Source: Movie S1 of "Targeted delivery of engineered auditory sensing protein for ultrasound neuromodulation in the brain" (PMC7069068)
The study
The authors use microbubbles and 1-MHz ultrasound to deliver a plasmid encoding an engineered mouse Prestin (N7T, N308S; tagged with Venus), a transmembrane protein of the auditory system, into cultured cells and mouse brain, and then test how cells respond to 0.5-MHz ultrasound.

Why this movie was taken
It is the live imaging of cultured SH-SY5Y neuron-like cells with or without Prestin plasmid. Red is the calcium sensor R-GECO (co-transfected as CFP-R-GECO; brighter when calcium rises). Imaging starts 10 s before a 3 s ultrasound exposure (0.5 MPa, 2000 cycles, 10 Hz pulse repetition) and lasts 70 s in total. Scale bar 10 µm. The first and last frames show different fields, so the file probably plays recordings one after another; which condition comes first is not certain. The last frame is stamped 70 s; the first has no clock. The meaning of the white arrows in the first frame is not stated.

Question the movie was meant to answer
Does the calcium signal in the cells change around the ultrasound exposure, and does this differ between cells with and without Prestin?

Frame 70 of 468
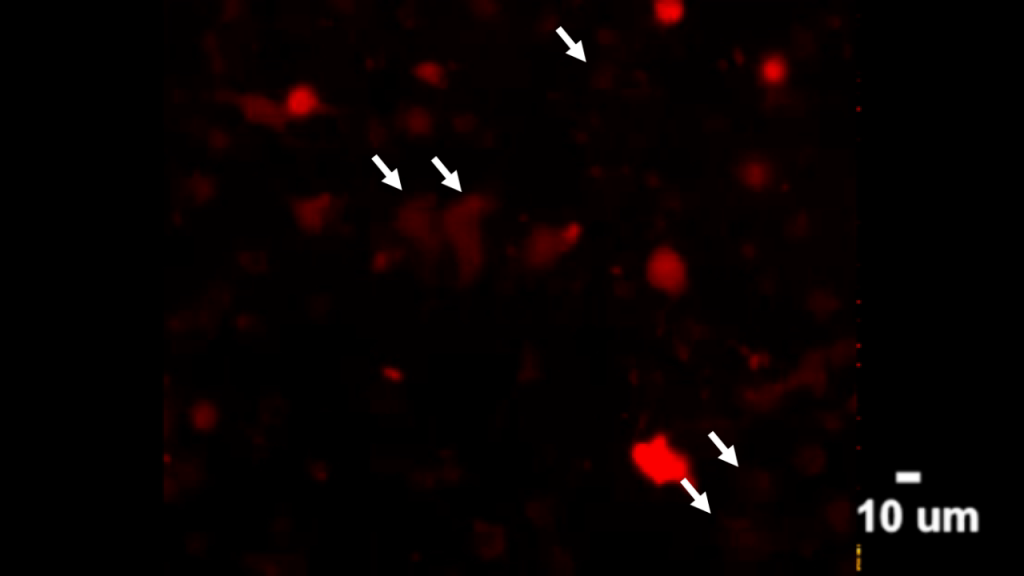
These are SH-SY5Y cells, a human neuroblastoma line with neuron-like properties, carrying the calcium sensor R-GECO, and the title before this field names them as Prestin-expressing. Such cells normally hold cytosolic calcium near 100 nM, about ten-thousand-fold below the medium, by pumping it out or into the ER, so even brief channel opening or store release can raise it sharply. Calcium-bound calmodulin then folds onto its target peptide within R-GECO, and the fluorophore brightens.

Prestin is the voltage-driven membrane motor of cochlear outer hair cells; N7T and N308S are substitutions found in many echolocating species, and in other cell lines they made mouse Prestin respond to ultrasound when the wild type did not (PMC12846731). The experiment asks whether this Prestin makes cells responsive enough to a 3 s exposure to raise calcium. How it would do so, perhaps by coupling membrane tension to channels, is not something this movie can show.

The cells differ widely in signal: one angular cell saturates the detector, several compact, rounded cells are bright, and spread or elongated cells are dim. Two arrows mark adjoining dim cells, and the other three mark cells so faint that they are almost dark. Uneven transfection probably explains much of this, though the brightest cells could also be calcium-loaded or stressed. The faint cells have the most room to report a rise; the interior of the saturated one has none. Venus is not shown, so which individual cells carry Prestin is unknown, and no clock yet fixes the ultrasound.

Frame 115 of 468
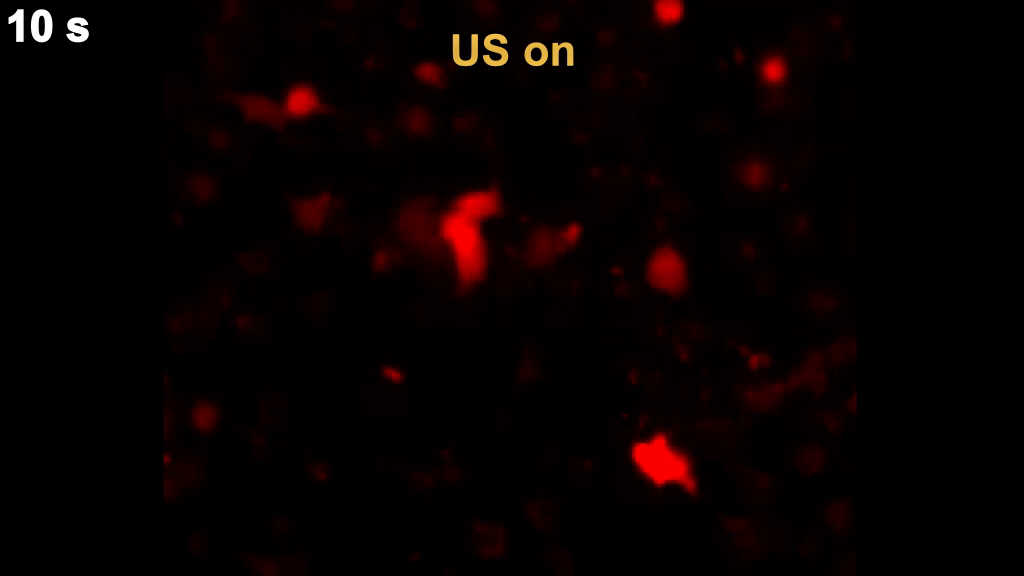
One elongated, bent cell has raised its cytosolic calcium steeply as ultrasound comes on. Its R-GECO signal is low and steady when the 5 s stamp appears, more than doubles while that stamp still stands, and is about four times baseline, filling the cell body and bent end, once the clock reads 10 s and "US on" shows. The first brightening therefore precedes the caption by a moment, perhaps only because captions and images are loosely aligned, so strict order after onset is not established, nor can these frames show where in the cell the rise began.

Calcium probably entered through channels opened by membrane stress or depolarization, perhaps amplified by ER release. A membrane tear could look the same, and recovery would help separate them. The early start also keeps a spontaneous transient possible.

The arrowed rounded cell beside it is still dim, as are most others, so no spread between neighbours is visible so far, and a focus shift or general heating is unlikely to explain the rise. Such selectivity would fit uneven Prestin expression, but sensor level or excitability could also differ. The arrows may mark responders, though only one has brightened so far.

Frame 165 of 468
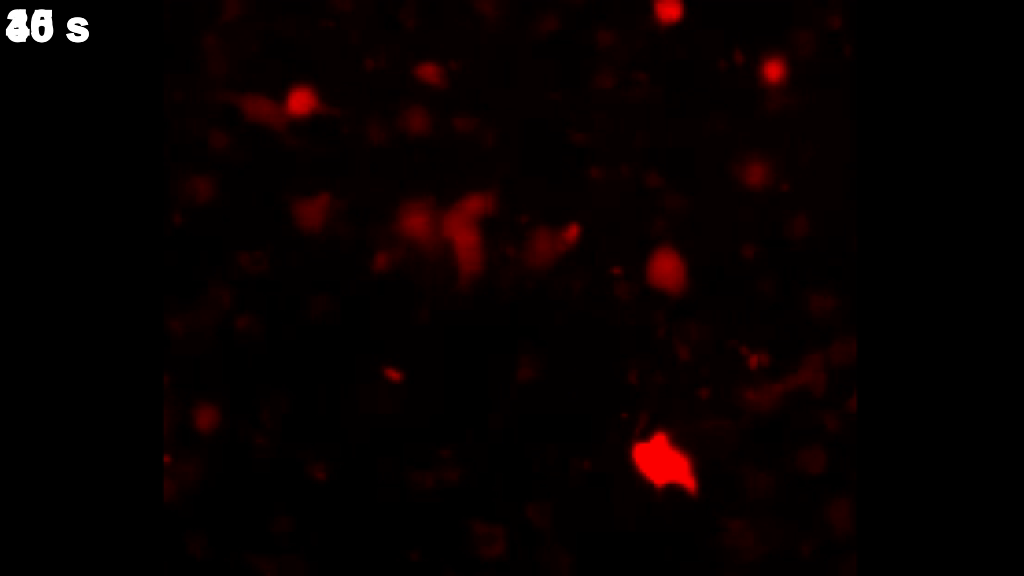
The bent cell is clearing its calcium load while other cells go through later transients of their own. Its R-GECO signal holds about four times baseline to 15 s and then falls steadily, losing about half the rise by 30 s, probably because SERCA, plasma-membrane pumps and Na⁺/Ca²⁺ exchange outpace remaining influx. Steady neighbours argue against bleaching. Purified R-GECO1 dims with a half-time near 0.1 s (PMC3586699), so the decline mostly reflects the cell. Recovery makes a lasting membrane tear unlikely, though a small, resealed one remains possible.

The adjoining rounded cell brightens by 15 s, peaks near 20 s at almost three times baseline and then partly recovers. Two distant, previously near-dark cells light up four- to six-fold by 15 s and fade by about 30 s, and a faint arrowed cell elsewhere brightens briefly near 20 s. All five arrows therefore mark responders. The angular cell probably responds too: its interior is clipped, but its edge brightens from 15 s, peaks at 20-30 s and outlasts the glow of the pair beside it.

The rounded cell could have been recruited by ATP released from the bent cell or through gap junctions, but it starts together with the distant cells, which favours independent, delayed activation, perhaps with ER release. Most cells stay unchanged, so responsiveness remains selective.

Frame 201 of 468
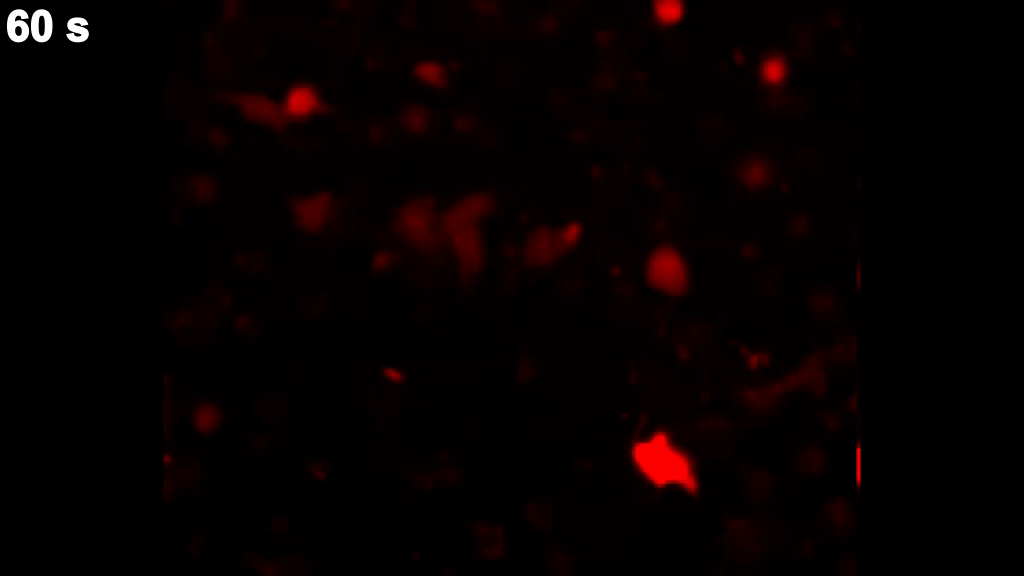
The responding cells are nearing their resting calcium but have not all reached it, and no clear new transient starts between about 40 and 60 s. Allowing for a slight dimming shared by the field from about 45 s, R-GECO in the bent cell falls from nearly twice its own baseline to about a fifth above it. The adjoining rounded cell pauses in its decline at about 35-45 s, while the bent cell keeps falling, and is still about a third above baseline at 60 s. Such a slowing decline is expected as calcium nears its set point: pumps lose drive, while mitochondria may slowly return calcium they absorbed. The pause could also be a little renewed influx or release in that cell.

Recovery over tens of seconds is much longer than the 3 s exposure and than typical calcium transients from single action potentials in neurons. Prolonged influx or ER release probably outlasted the stimulus. The single, unrepeated episode weakens the case for spontaneous oscillation, though a short recording cannot exclude it. Sensor leakage through a damaged membrane could also dim a cell, and the CFP reference could test that.

The angular cell stays clipped inside, yet its edge is slowly dimming from its peak, so it too probably is clearing a calcium rise.

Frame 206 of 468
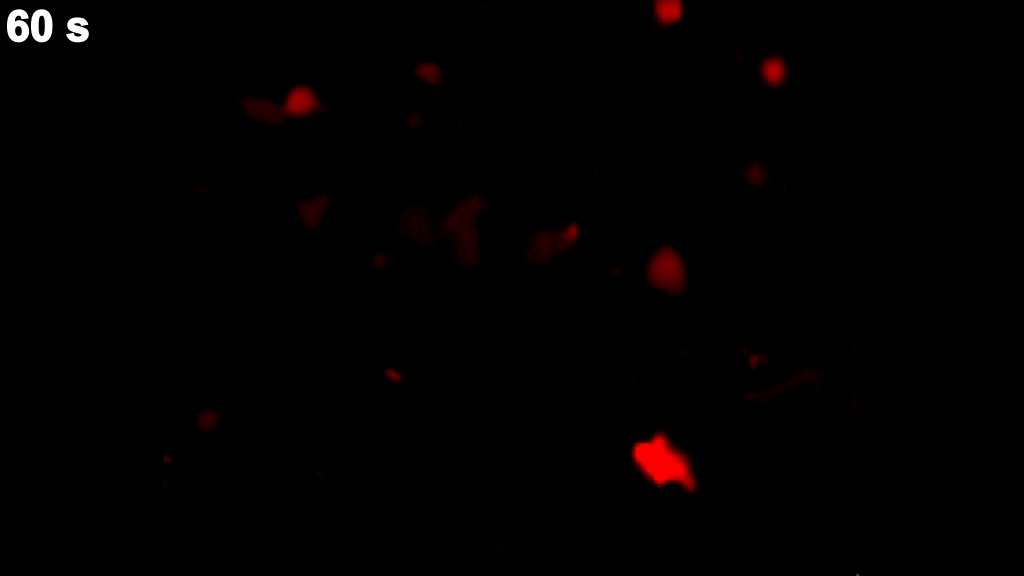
The cells show no convincing calcium change here; they probably remain near the resting state most responders had reached. R-GECO dims abruptly in responders, unresponsive cells and faint background alike, while the clock still reads 60 s. Calcium pumps work cell by cell, with rates set by each cell's own load, so they would not lower signal across a whole field at once. Outlines stay sharp and bleaching would be gradual. The faintest cells vanish while bright ones lose only about a third, so a change of display floor or background subtraction is a better explanation than weaker illumination, and brightness should not be compared across this step.

Relative brightness still carries some information. The bent cell stands out slightly from the arrowed rounded responder beside it, which fits a little residual calcium or simply more sensor. The interior of the angular cell remains saturated despite the dimming, so its signal lies well above the display ceiling. High sensor expression could explain that, with or without residual calcium from its own rise.

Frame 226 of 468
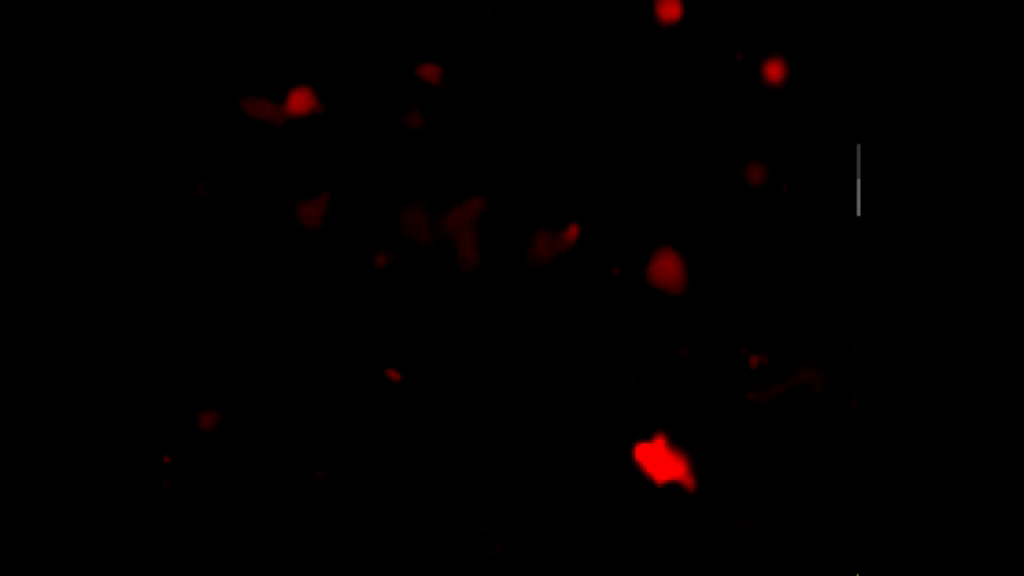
The cells stay at rest through the end of this recording. No R-GECO transient starts between 60 and 70 s, and the earlier responders do not fire again. The small brightening and dimming in these frames is shared by responders and non-responders and reverses at once, which supports my earlier reading of a display effect rather than calcium handling.

Each visible responder therefore made one calcium episode, beginning between just before the ultrasound caption and about 10 s after it, and then stayed quiet. Clearance evidently keeps up with any remaining influx, so these cells probably regained a stable membrane barrier, although lasting minor injury would not show here. The angular cell keeps its outline, with no visible blebbing or collapse, and its edge had brightened and dimmed like the other responders. That favours a live cell with much sensor over lethal overload, but 70 s is short.

This culture is titled Prestin-expressing, and responses in only some of its cells would fit uneven expression, but only a matching recording without Prestin can show whether Prestin is needed.

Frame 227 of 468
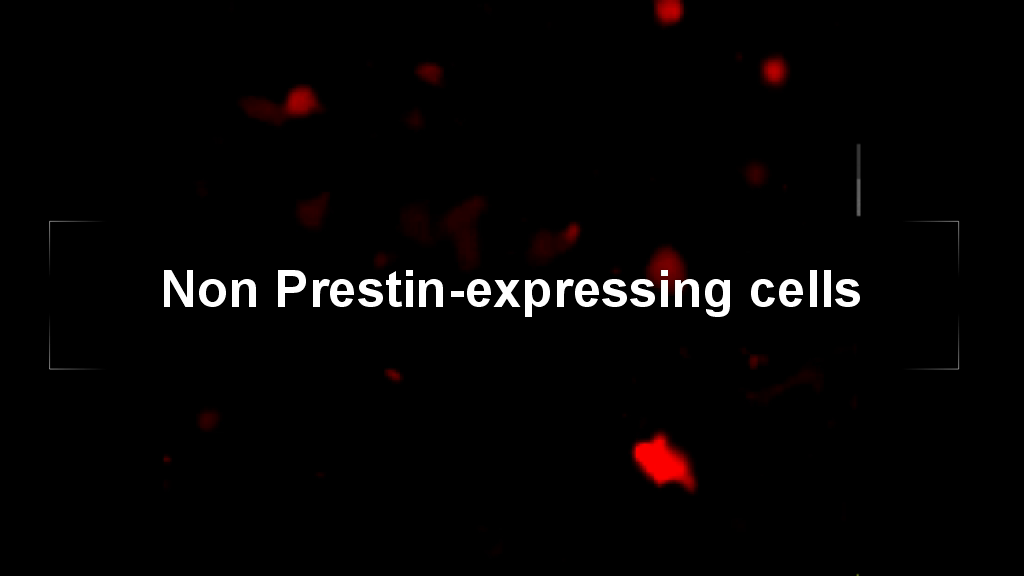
The cells do not change here: R-GECO stays as it was in responders, non-responders and the saturated angular cell, so no new calcium event has begun. A caption reading "Non Prestin-expressing cells" appears over the still-unchanged field. It introduces the next recording and does not describe these cells, because this culture was titled Prestin-expressing before it began.

The comparison now tests what SH-SY5Y membranes do without Prestin. Mammalian cells carry native stretch- and voltage-sensitive channels, and in other work ultrasound raised calcium moderately in neurons expressing only Venus (PMC12846731), so a few control responses would not be surprising. If control cells stay flat, Prestin probably lowers the threshold for calcium entry or release. If they respond similarly, native channels or brief membrane injury would explain the earlier transients better.

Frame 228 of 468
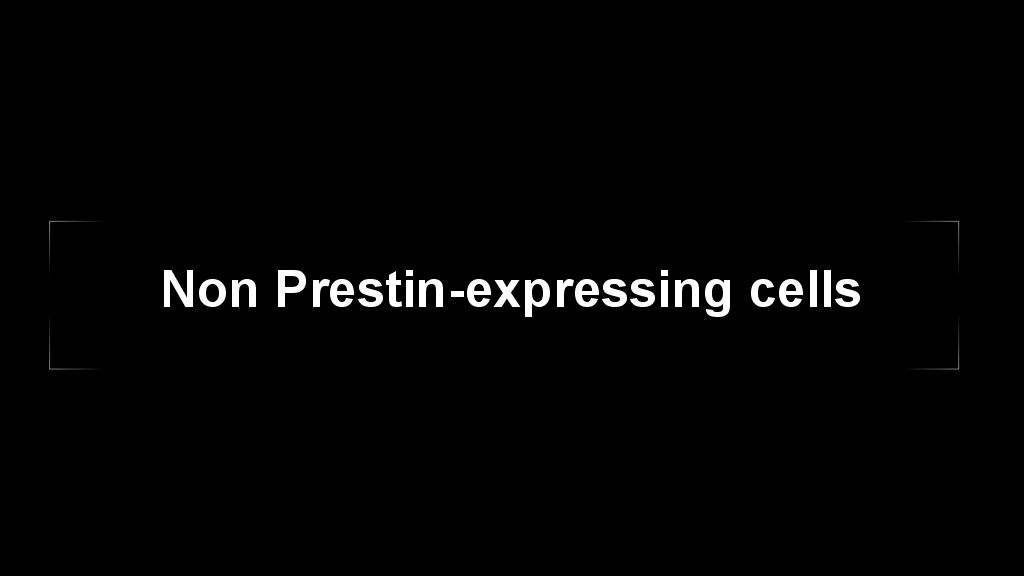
No cells are in view now, so this interval says nothing about calcium. All the cells vanish together, including the saturated one, because the recording has been cut, not because they lost sensor or died. The caption now stands alone on an empty field, as the title "Prestin-expressing cells" did before the first recording, so it belongs to the recording that follows.

The coming cells must still carry R-GECO to be seen, so they should differ mainly in lacking the Prestin plasmid, though the caption does not say whether they received an empty vector. That matters because transfection itself can stress membranes and alter resting calcium. A flat control would be most informative if its cells start dim enough to show a rise and look as healthy as the first culture. Even then, one field per condition with only a few responders would be modest evidence.

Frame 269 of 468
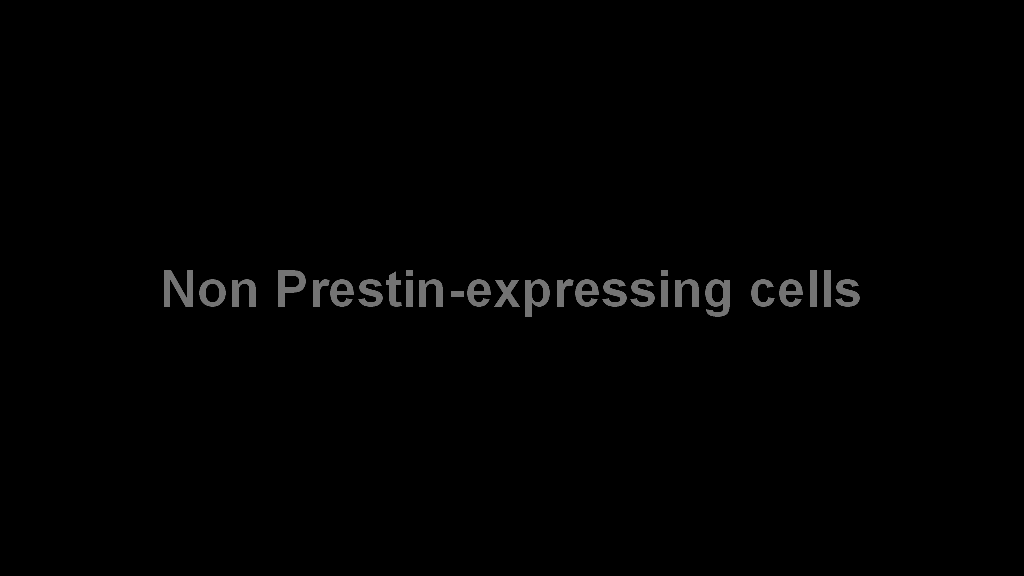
No cells are in view during this interval, so it adds nothing about calcium in either culture; the caption only fades on an empty field.

The earlier responders do tell us when to watch the control cells. The bent cell rose by 10 s, others brightened by 15 s, its adjoining neighbour peaked near 20 s, and one faint cell brightened only near 20 s. A fair control therefore has to stay flat through roughly 10 to 30 s, not just during the 3 s exposure, because slower routes such as ER release or ATP signalling between cells could delay a response. Steady signal before 10 s could rule out only frequent spontaneous firing; the whole recording is the better test of rare transients. A response in only one or two control cells would still leave native channels or membrane injury as possible causes.

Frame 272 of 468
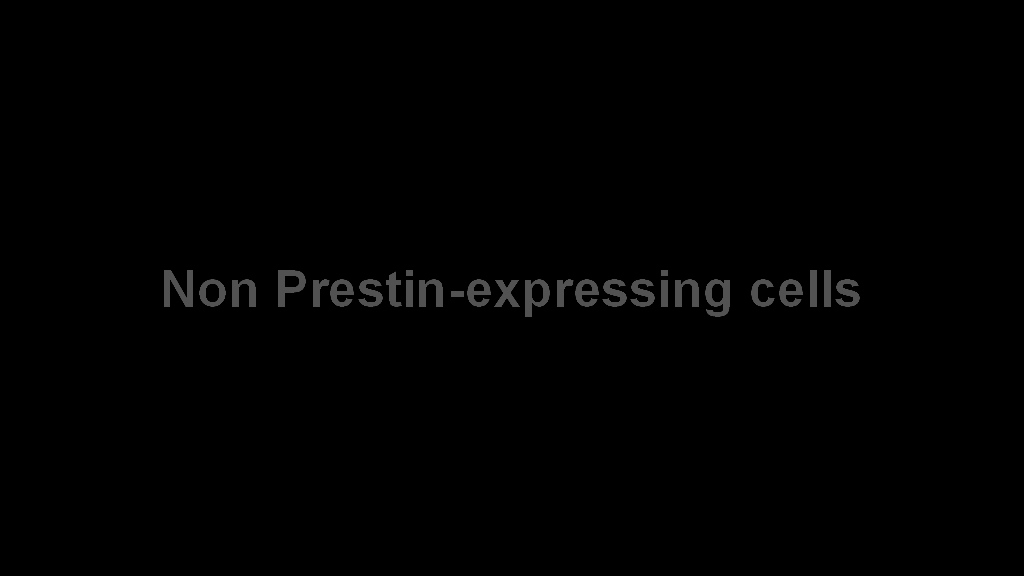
No cells are in view yet, so neither culture's calcium can be read here; only the title for the control cells continues to fade.

If cells without Prestin stay quiet for their whole 70 s, transients arising from the cells' own excitability become a less likely explanation for the clustered responses in the Prestin-expressing culture. Such quiet would still not show how Prestin acts, since it could change membrane mechanics, membrane voltage or simply the cells' general sensitivity, and R-GECO reports only the calcium that results.

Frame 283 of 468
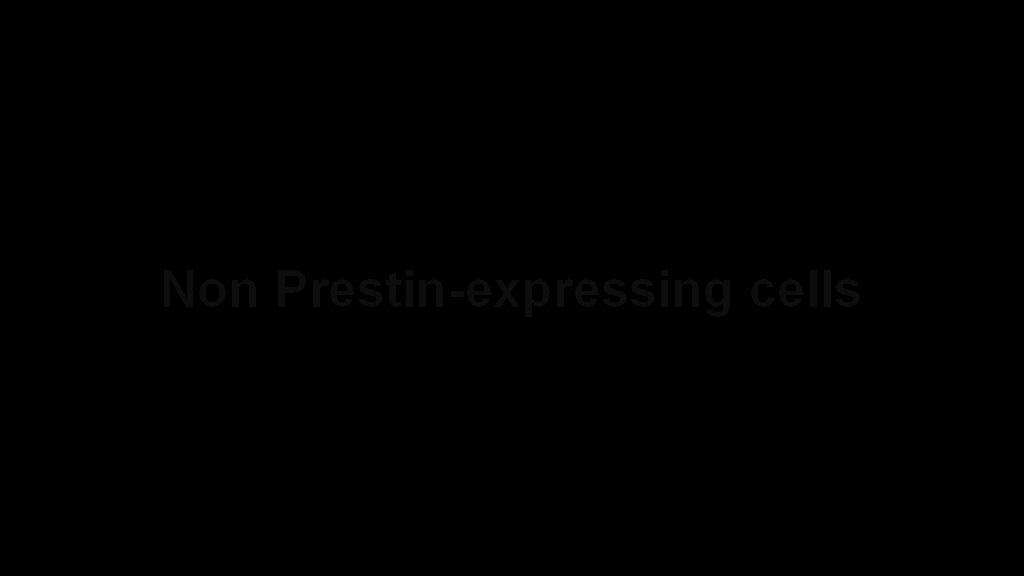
No cells are in view yet, so this interval tells us nothing about calcium in either culture. Even strong brightening reveals no dim cells behind the almost-vanished title, so the dark field is a gap between recordings and should not be read as a quiet control culture. The responses seen in the Prestin-expressing cells still have nothing to be compared with.

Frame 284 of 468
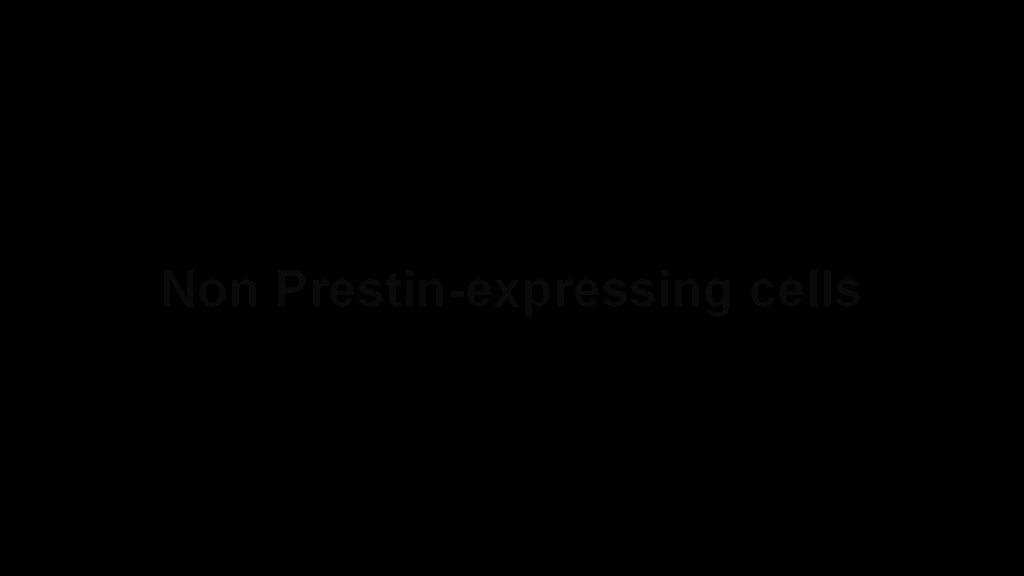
No cells are in view in this interval either: only the title for the cells without Prestin fades a little further, so neither culture's calcium can be read. The earlier conclusions stand unchanged. Several SH-SY5Y cells in the Prestin-expressing culture each raised calcium once and largely recovered, and whether Prestin was needed for that remains untested until control cells appear and are followed through their own ultrasound exposure.

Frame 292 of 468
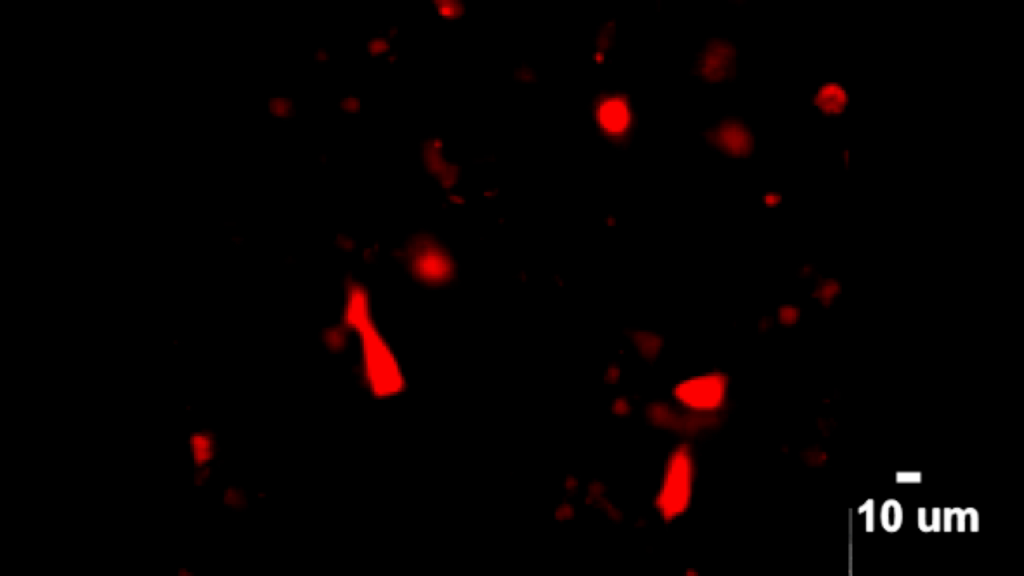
The SH-SY5Y cells without Prestin are now in view, but they have not been seen to respond to anything yet. They appear because the second recording has begun, so their brightness is a starting condition and not a calcium rise. Their R-GECO signal shows that this culture took up and expressed the sensor plasmid, which makes it a better control than untransfected cells.

Signal again varies widely. An elongated cell, a compact wedge-shaped cell, a spindle-shaped cell below it and a rounded cell are all at or near saturation. The elongated and spindle shapes suggest attached, living cells, so high sensor expression is probably a better explanation than lethal calcium overload, though raised resting calcium remains possible. These cells could hide a further rise. The fair test lies in the dimmer cells, such as the one between the wedge and the spindle, which have room to brighten. With no clock visible, ultrasound timing is not established.

